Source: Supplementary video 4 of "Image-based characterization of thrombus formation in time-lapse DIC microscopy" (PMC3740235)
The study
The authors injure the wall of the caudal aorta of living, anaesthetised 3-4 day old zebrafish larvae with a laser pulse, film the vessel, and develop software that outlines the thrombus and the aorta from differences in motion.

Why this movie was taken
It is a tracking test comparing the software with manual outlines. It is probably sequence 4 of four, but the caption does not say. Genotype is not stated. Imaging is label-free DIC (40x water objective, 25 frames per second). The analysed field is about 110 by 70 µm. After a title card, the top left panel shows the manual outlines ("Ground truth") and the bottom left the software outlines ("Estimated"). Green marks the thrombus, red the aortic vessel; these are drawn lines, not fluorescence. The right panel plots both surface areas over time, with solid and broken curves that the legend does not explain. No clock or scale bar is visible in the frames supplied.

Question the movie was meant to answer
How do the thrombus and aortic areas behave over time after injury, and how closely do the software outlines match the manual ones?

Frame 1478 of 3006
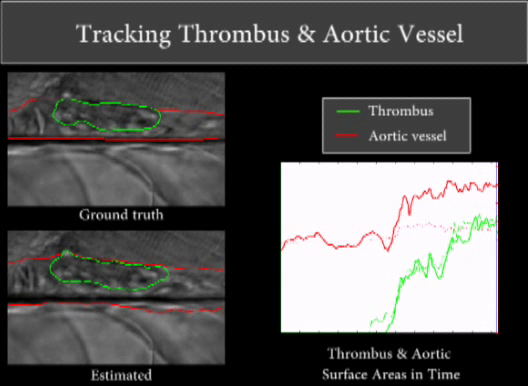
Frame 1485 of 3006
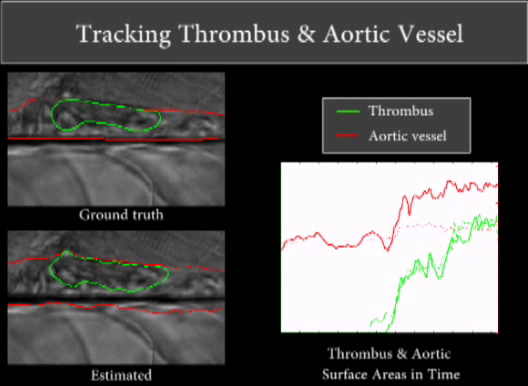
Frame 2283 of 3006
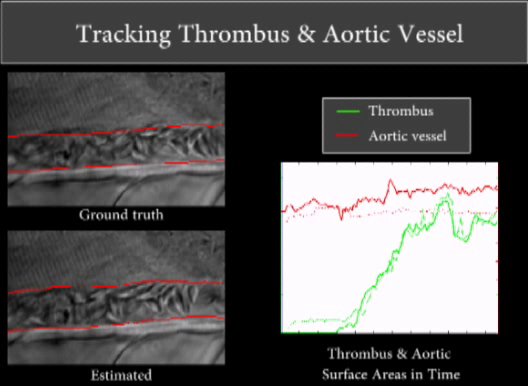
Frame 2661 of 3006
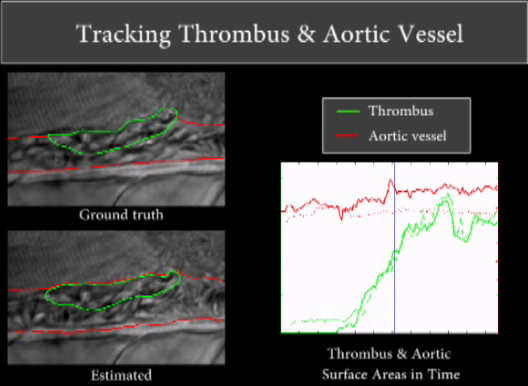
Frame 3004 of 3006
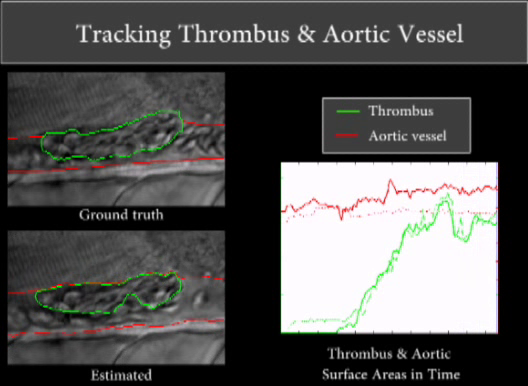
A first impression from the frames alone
A side branch stops carrying moving cells while the aorta stays open. The notes record cells in this band stopping about 60% of the way through sequence 4, near frame 1993 and again at the same point of the replay. They do not restart, although cells keep moving in the aorta beside the notochord. In the manual outline the clot is then nearly 80 µm long. A wall clot that leaves its parent vessel open might still starve a branch by covering its mouth, or by lowering the pressure across it. Plasma skimming could also leave the branch perfused but free of cells. The movie measures only thrombus and aortic area, so it would miss this effect. The stop is observed. The vessel's identity and the cause are inferred, and the replay is not an independent repeat.

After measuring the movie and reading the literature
Side vessel stops carrying cells beside growing clot
In 2 of 4 films of zebrafish larvae with an injured tail artery, a small vessel meeting the artery beside the growing clot stopped showing moving blood cells until filming ended, while cells kept moving in the artery; why it stopped was not tested.

What was not tested comes first: these files hold no uninjured larva, other focal plane or plasma tracer, and attempts at flow direction and speed failed. The cause is therefore inferred throughout.

What is seen is solid. In sequence 4, blurred cell pulses cross the notochord below the aorta until frame 1987. All 40 later samples on the band's left edge are quiet, about 20 s, against a longest earlier pause of 4. Control patches do not change, and focus, drift and splicing do not explain it. The two streaks pulse together, r=0.89, and form rings, so they are most simply one out-of-focus vessel. Cells keep moving in the aorta: upstream 37.0 to 34.9, under the clot 33.2 to 29.3.

The stop occurs in 2 of 4 sequences. In sequence 1 a band joining the aorta at the clot fades by 681, shows a brief event near 713, and is then quiet for about 20 s; a sparser neighbour is weaker evidence. Sequences 2 and 3 keep active branches. Sequence 2's lies away from the clot, but sequence 3's late clot lies across from the branch without stopping it, so a clot opposite a branch is not enough.

Several measurements go against a simple story. Traffic was already intermittent, dipped to 67% of samples, partly recovered, and tapered for about 4 s before the end. The lumen at the branch foot stayed open in plane, and most of its narrowing, 47 to 34 px, came after the stop. Clot-tip timing was too noisy. The right streak stays slightly above background.

I give 55% to a clot-caused stop, with sealing out of plane ahead of pressure loss or skimming, 18% to natural intermittency, 15% to an embolus, 10% to laser damage and 2% to artefact.

The text and figures I opened (Figs. 5, 9, 13-16) treat collaterals as a segmentation nuisance and plot only clot and aortic area. Figs. 1, 4 and 12 also show this experiment and remain unopened. The nearest paper I opened, PMC5747476, describes cells nearly blocking these vessels and strongly varying flux, without a clot. Obstruction starving neighbours is known. What remains new is lasting loss of cell traffic beside a non-occlusive aortic clot in 2 of 4 sequences. Labelled red cells, endothelium and plasma, with uninjured larvae, would decide it.

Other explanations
1. Clot or a lodged cell seals the mouth out of the focal plane (about 30%, within the clot-caused 55%). For: lasting stop; in Seq. 1 the junction slowly becomes static. Against: in Seq. 4 the notochord-side lumen at the foot keeps moving (x85-110, y117: 18.2 in 1850-1933, 32.8 in 1933-1990, 26.5, then 24.6); in Seq. 1 one event enters the foot at 713.
2. Reduced pressure past the narrowed aorta, or plasma skimming, without sealing (about 20%, within the 55%). For: lumen open in plane. Against: most in-plane narrowing comes after the stop (47 px to 34 px), and the speed proxy under the clot is unchanged. Plasma and pressure unmeasured.
(About 5% of the 55% is left for other clot effects.)
3. Natural intermittency of intersegmental traffic (about 18%). For: earlier pauses, the 1820-1910 dip, the pre-stop taper, and known large variation in flux. Against: 40 quiet samples against at most 4 before, and the Seq. 1 repeat. No uninjured control.
4. Embolus further along the branch (about 15%). None seen; the band is blurred.
5. Laser damage to, or constriction of, the branch (about 10%). Not testable; delayed by tens of seconds.
6. Focus shift, drift, splice or display artefact (about 2%). Checked and not supported.

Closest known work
Nearest opened: PMC5747476. Same vessels: red cells nearly block 4 dpf zebrafish intersegmental arteries, feed back on flow, and fluxes vary greatly. Differs: no injury or clot. What is left as new is a lasting loss of cell traffic in such a vessel beside a clot that leaves the aorta moving, seen in 2 of 4 sequences.
Others opened:
- PMC8421069: simulated single-capillary occlusion in mouse cortex, citing in vivo speed losses up to 90% downstream. Same principle; different organ and a fully occluded capillary.
- PMC10721208: zebrafish intersegmental flow model; notes that a local clot can redistribute flow. No clot experiment.
- PMC7826895: laser venous thrombosis in larvae scored by time to occlusion; no branch passage returned.
Not opened, search openings only: PMC4552763, simulated complete separation of plasma and cells at a bifurcation; PMC4971715 and PMC8846983, clinical side-branch or mouth occlusion.
My searches found no report of this in larvae; the search covers titles and abstracts of open papers only.

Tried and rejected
- Drift, focus loss and splice: checked and not supported.
- Two separate branches: not supported, r=0.89 and ring-shaped blurs.
- Clot-tip timing: failed, tip reads 66, 140, 81 px around the stop.
- Branch flow direction: unresolved at 0.3-0.5 s sampling.
- Speed proxy: no change under the clot (0.32±0.10 before, 0.33±0.08 after), so no support for a speed change.
- In-plane narrowing as trigger: came out against, since most narrowing followed the stop.
- First replay alignment used a wrong crop; redone in a check, giving the same kept frames and no new time points.
- Earlier wording that the branch stopped within about one second is withdrawn because traffic tapered for about 4 s first.
- Could not be run: uninjured control, other focal planes, plasma tracer, unopened figures (no calls left).

